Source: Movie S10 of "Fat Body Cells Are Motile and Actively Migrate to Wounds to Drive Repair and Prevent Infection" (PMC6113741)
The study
The authors use a laser to make small wounds in the epithelium of living Drosophila pupae, about 16-18 h after puparium formation, usually in the ventral thorax, and film fat body cells, the fly equivalent of adipocytes. At this stage these are large, separate cells in the body cavity.

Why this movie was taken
The fat body is known to make antimicrobial peptides systemically during infection; this movie looks near a wound. The pupa carries Attacin>GFP (green), a reporter for expression of the antimicrobial peptide Attacin, and Lpp-Gal4 driving membrane-targeted myr-td-Tomato (red) in fat body cells. After wounding it was placed on a drop of RFP-labelled E. coli for 5 min, then imaged. The cuticle hole is so small that bacteria generally stay outside, but their molecules can enter. Single confocal panel, probably a projection; the wound is not marked in the frames seen. Clock in h:min:s, from 00:10:00 to 03:20:00, about 10 min per frame. Scale bar 20 µm.

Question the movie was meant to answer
Does Attacin reporter signal change after an infected wound, and if so when, where and in which cells?

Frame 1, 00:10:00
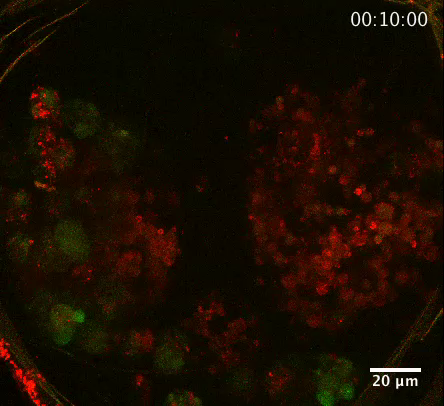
Fat body cells, the fly's counterpart of adipocytes and liver, store nutrients and supply antimicrobial peptides to the hemolymph. In the pupa they have separated into large single cells. Here myr-tdTomato outlines one probable fat body cell about 75 µm across, packed with rounded, sometimes ring-like profiles that are likely membranes around droplets or storage granules. A smaller labelled mass lies across a dark gap, perhaps a second cell only partly captured.

In other work, DAP-type peptidoglycan from Gram-negative bacteria such as E. coli activates the Imd pathway, and Relish then switches on genes including Attacin. Molecules entering through the cuticle hole could therefore trigger the reporter even if the bacteria stay outside. The experiment asks whether fat body cells near the wound respond.

At 10 min, the large cell shows little Attacin>GFP. Weak signal instead sits in scattered rounded bodies of about 10–15 µm, a size that would suit hemocytes, although their identity is uncertain. Because GFP must be transcribed, translated and matured, this signal probably predates infection or is partly autofluorescence, so it serves as the baseline. The brightest red-channel specks, including the strip at the tissue edge, are ambiguous, since RFP-labelled bacteria and tdTomato share that channel.

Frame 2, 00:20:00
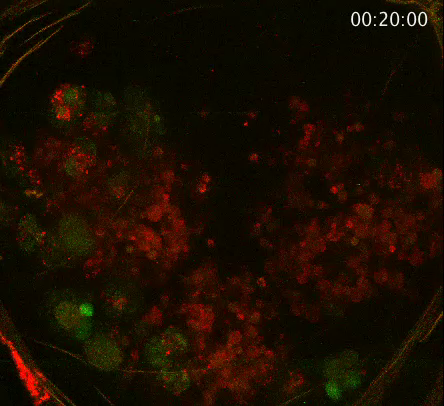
The fat body cells are shifting relative to one another, but they have not visibly switched on Attacin. The labelled mass across the gap now shows more of its granular interior, which supports reading it as a second cell. More myr-tdTomato-labelled material occupies the space below, while the first cell looks dimmer and less complete along its upper and gap-facing sides. Fat body cells could be moving or changing shape here, or they could be drifting in depth. Several rounded bodies also shift by up to about 8 µm, unequally, so two frames cannot establish migration toward a wound.

Attacin>GFP stays in the same sort of rounded bodies as before, without a convincing rise. That fits the time needed for signalling, transcription and GFP maturation. Some of these bodies overlap bright red-channel specks that moved along with them. If they are hemocytes, the specks may be engulfed fat body debris, though bacterial RFP cannot be excluded.

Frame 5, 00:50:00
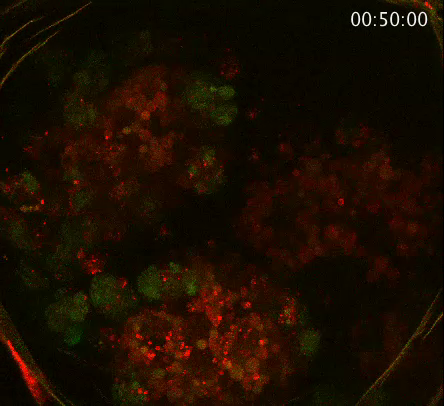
The fat body cells are rearranging in the body cavity, but none has clearly switched on Attacin by 50 min. The granular material noted below the gap now reads as a third fat body cell. The labelled interior on one side shifts away from it, opening a dark space where the two had almost touched. The lower cell first recedes, then pushes back into view with more interior exposed, so this is not steady travel toward one site. Cortical contraction could drive it, but hemolymph flow, body movement or changes in depth could also contribute.

Attacin>GFP remains in the small rounded bodies along the fat body cell margins. One speck-containing group shifts with the lower cell as that cell comes forward, suggesting it is attached to or pushed by it. Some bodies look more distinct, yet the brightest early ones fade or leave the plane, so individual differences do not add up to induction. Fat body interiors retain mainly myr-tdTomato signal, as expected if reporter GFP is still accumulating.

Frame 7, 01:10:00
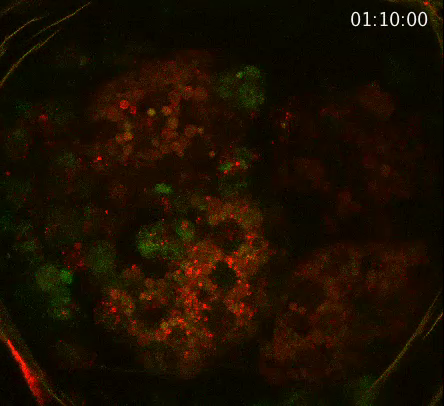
The lower fat body cell moves as a whole into the gap beneath the second cell. Its leading and trailing margins both advance, by roughly 20–25 µm at the front and mostly before 1 h, so this is more than a protrusion. The surrounding cuticle stays fixed, so the pupa has not drifted. Pupal fat body cells are known to swim through hemolymph by rearward actomyosin waves [PMC12148041], a plausible drive here, but hemolymph flow could also carry the cell: rounded bodies beside it shift the same way, while those near the second cell shift sideways. Without a marked wound, the goal of this movement is unknown.

Several round spaces inside the moving cell exclude myr-tdTomato and are bordered by bright specks. They are probably large lipid droplets, one perhaps the nucleus. The first cell fades from view, and another labelled mass, probably a further fat body cell, appears beside the lower one.

Attacin>GFP is still brightest in the rounded bodies, but a faint GFP haze now fills the lower cell. Where the two cells carry equal myr-tdTomato, the lower one holds slightly more GFP than the second cell, a difference barely present at 50 min. This may be the start of induction, though the cell is also changing depth.

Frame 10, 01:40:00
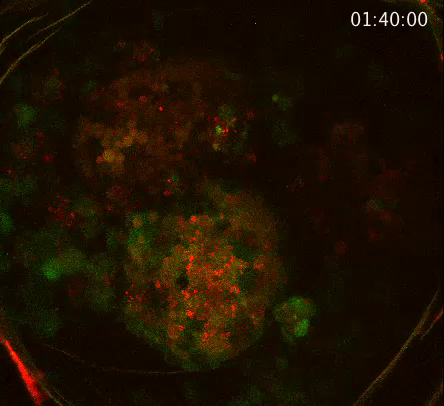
The lower fat body cell is now clearly switching on Attacin. The faint GFP seen at 1 h 10 min climbs steadily and roughly doubles above background by 1 h 40 min, across the interior and along the rim. Myr-tdTomato rises only by about a fifth, so a depth change alone is a poor explanation. Peptidoglycan sensing through Imd and Relish is a likely route, but the response is early: in larvae injected with E. coli, activation of another peptide gene, Diptericin, is reported at 3–5 h [PMC12885378]. A different reporter, stage or local dose could explain that. The upper cell gains little beyond granules bright in both channels, possibly autofluorescent, so the response is uneven.

A large space that was dark inside the lower cell now holds GFP, so it is more likely nucleus or granule-free cytoplasm than the lipid droplet I suggested. Another space stays dark, as a droplet would.

This cell also becomes rounder and more compact, while its neighbour beside it recedes from view. A GFP-positive cluster, possibly hemocytes, appears to travel roughly 30 µm to the lower cell's flank in 20 min, by crawling or in hemolymph flow.

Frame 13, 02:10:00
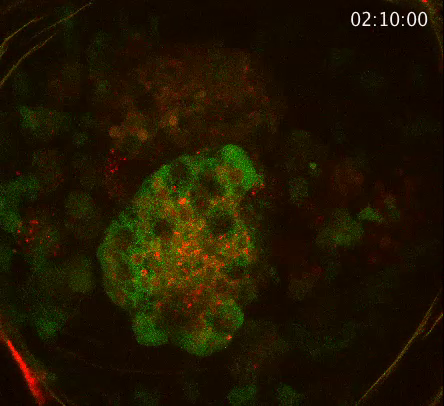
The lower fat body cell is now strongly expressing Attacin. Its mean GFP climbs by similar steps every ten minutes and ends about 1.7 times higher above background than at 1 h 40 min, while myr-tdTomato stays level. Such a near-constant rate resembles that of larval fat body cells making Diptericin after infection [PMC12885378]. The rim and lobes brighten most conspicuously, especially from 2 h, as expected for soluble reporter in cytoplasm unobstructed by droplets. Several round spaces now stand out as GFP-poor, so the space I called probable nucleus or granule-free cytoplasm may be a droplet after all.

The cell also goes from round to lobed. Lobes at 2 h differ from those ten minutes later, and the cell shifts toward its upper neighbour until they nearly touch. Cortical actomyosin contraction could push cytoplasm into such lobes. Another possibility is contact: in another movie of this study, a fat body cell pressed onto a wound forms similar blunt lobes and looks brighter while there. Contact could therefore sharpen and brighten the rim here, but it would not explain a rise that began earlier in the interior.

The upper cell gains only a weak GFP haze, so the response is still local or cell-specific. The GFP-positive cluster leaves the lower cell's flank, arguing against stable attachment.

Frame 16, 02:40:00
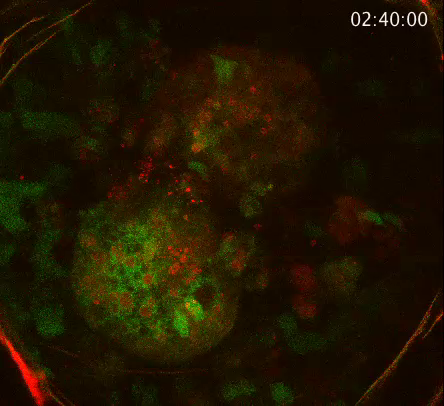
The lower fat body cell retracts through a burst of shape change while keeping its Attacin reporter. By 2 h 20 min it has withdrawn from about a quarter of its former outline, leaving several blunt, GFP-rich protrusions. The longest reaches roughly 20 µm toward the upper cell, its tip about 10 µm beyond the old edge, so there is some extension as well. They contain little granular myr-tdTomato, as expected if cortical actomyosin contraction squeezes fluid cytoplasm outward or pulls the granular body away from them. By 2 h 30 min most are gone and the cell is rounder, so they are transient, not sustained crawling. Fat body cells leaving a wound in another movie of this study also draw in blunt lobes, so this cell may be letting go of a surface, although no wound is marked. A GFP-positive body stays in the gap between the cells: possibly a pinched-off or obliquely sectioned protrusion, or a hemocyte.

By 2 h 40 min the lower cell's GFP looks weaker, but its rim has blurred too. Because GFP is stable, a depth change explains this better than reporter shutdown. Two bright patches within its outline may be granule-poor cytoplasm or overlying cells.

The upper cell shows more of its interior but remains mostly low in Attacin>GFP. One angular patch brightens locally, too confined to establish induction.

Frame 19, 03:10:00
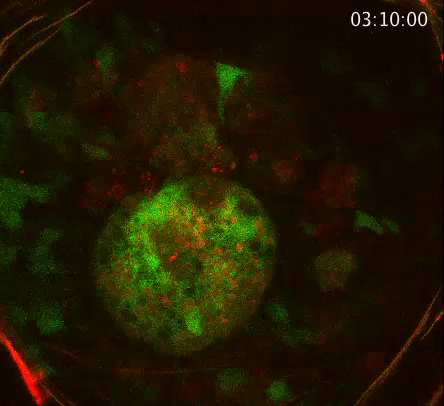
The lower fat body cell holds its Attacin response near its 2 h 30 min level, with ups and downs. Its mean GFP recovers by 2 h 50 min, dips at 3 h and is highest at 3 h 10 min, only about a tenth above 2 h 30 min. Fluctuation in both directions suits changes in shape and depth better than reporter being lost and remade, so any further strengthening is small. At 3 h 10 min GFP is concentrated in an arc on the side facing the upper cell, around a GFP-poor, granule-containing core. Because soluble GFP fills available cytoplasm, the arc probably marks granule-poor cytoplasm rather than local expression.

The cell bulges on one flank at 3 h, then rounds up ten minutes later, having moved roughly 10–15 µm sideways and slightly toward its neighbour. Repeated contraction of its cortex could drive this, though flow remains possible.

The angular patch over the upper cell now looks like a separate cell, probably a hemocyte: it sharpens and shows a thin process, so it was not fat body induction. Its GFP roughly doubles above its surroundings, which could mean Attacin is rising in this cell too, or that it is settling into the plane. The patches over the lower cell also shift independently of it, favouring overlying cells. The upper fat body cell dims and remains low in reporter.

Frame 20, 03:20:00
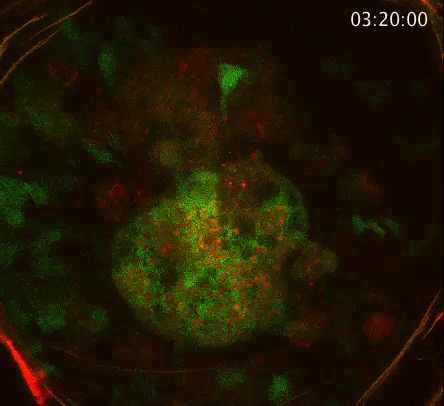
The responding fat body cell keeps its Attacin reporter as it changes shape again. Its rounded outline gives way to a GFP-rich lobe and a broader, dimmer bulge toward the upper cell, while both flanks shift sideways by very roughly 10 µm. The arc of GFP disperses into a more even, somewhat weaker mesh around GFP-poor spaces. Such rapid rearrangement supports the arc being displaced cytoplasm, probably moved by cortical contraction, rather than local expression; the lower peak brightness reflects spreading or depth more readily than GFP loss. The unusually straight border between lobe and bulge could be an optical shadow, so their contrast may not be biological.

A separate rounded body now touches the cell's flank, so the apparent bud there is not a new protrusion. The angular, probable hemocyte stays in place with its process.

The upper fat body cell remains low in reporter: since the start it has gained only a weak haze, roughly a fifth of the lower cell's rise, which could be scattered light or weak induction. Attacin induction is thus clear in one fat body cell, detectable from about 1 h 10 min to 1 h 20 min, but without a marked wound or an uninfected control, neither proximity nor infection can be established as its cause here.

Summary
Fat body cells supply antimicrobial peptides to the hemolymph. In other work, Gram-negative peptidoglycan activates Imd and Relish, which switch on Attacin. Here, fat body cells marked by myr-tdTomato show little Attacin>GFP from 10 to 50 min, while weak signal sits in small rounded bodies, probably hemocytes. The cells meanwhile shift in the body cavity: a third cell comes into view below from 20 min, and by 1 h 10 min it has moved as a whole beneath the second cell, while the first cell fades from view. This lower cell shows a slight GFP excess at 1 h 10 min, then gains GFP steadily until about 2 h 10 min to 2 h 30 min, without a matching rise in myr-tdTomato. It becomes lobed at 2 h, retracts at 2 h 20 min leaving transient GFP-rich protrusions, and rounds up. Its GFP then fluctuates around a high level, dipping at 2 h 40 min and 3 h and brightest at 3 h 10 min, probably through changes in depth and shape. At 3 h 20 min it is still strongly positive and changing shape, probably by cortical contraction. The upper cell stays low, with only a weak haze.

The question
Partly answered. Attacin reporter rises in one large fat body cell: it is near-absent at 50 min, detectable at 1 h 10 min to 1 h 20 min, clear at 1 h 40 min and strong from 2 h 10 min to 3 h 20 min. GFP maturation means transcription began earlier. This is early beside the 3–5 h reported for Diptericin activation in injected larvae [PMC12885378], so the trigger's timing needs a control. The upper fat body cell gains about a fifth as much, so the response is uneven among visible cells. Small GFP-positive cells are present from the first frame; some brighten later, but depth and arrival of new cells are not excluded. Identity across ten-minute gaps rests on continuity of position. With no marked wound, uninfected wound or unwounded control, and few cells, the movie cannot show that infection caused the rise or that it is wound-specific.

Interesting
1. Neighbouring fat body cells differ sharply in reporter. They may differ in peptidoglycan exposure, Imd sensitivity or timing; in larvae, fat body cells differ mainly in expression rate rather than delay [PMC12885378]. The difference is fairly clear, although depth dims the upper cell; the cause is unknown. Test with nuclear Relish imaging, a constitutive reference reporter, many cells at measured wound distances, and Imd or PGRP-LC knockdown.

2. The responding cell makes blunt, granule-poor lobes that come and go within about 10–20 min. A fat body cell at a wound in another movie of this study makes similar lobes, then withdraws, so they may mark surface or wound contact; actomyosin waves, known to deform and propel these cells [PMC12148041], could shape them. The shape changes are clear, the mechanism a guess. Test with faster volumetric imaging, a myosin reporter and fat body-specific myosin knockdown, with and without infection.

3. Small GFP-positive cells are mostly rounded early, many with red-channel specks; angular or elongated ones are prominent by 2 h 40 min. One, with a visible process by 3 h 10 min, brightens about threefold above its surroundings from 2 h 30 min to 3 h 10 min. Hemocytes may be spreading and switching on Attacin, as adult hemocytes do after Bacillus infection [PMC9726733], or cells may be arriving or entering the plane. Confidence is low. Test with a far-red hemocyte marker and unlabelled bacteria, to separate engulfed fat body material from bacterial RFP.

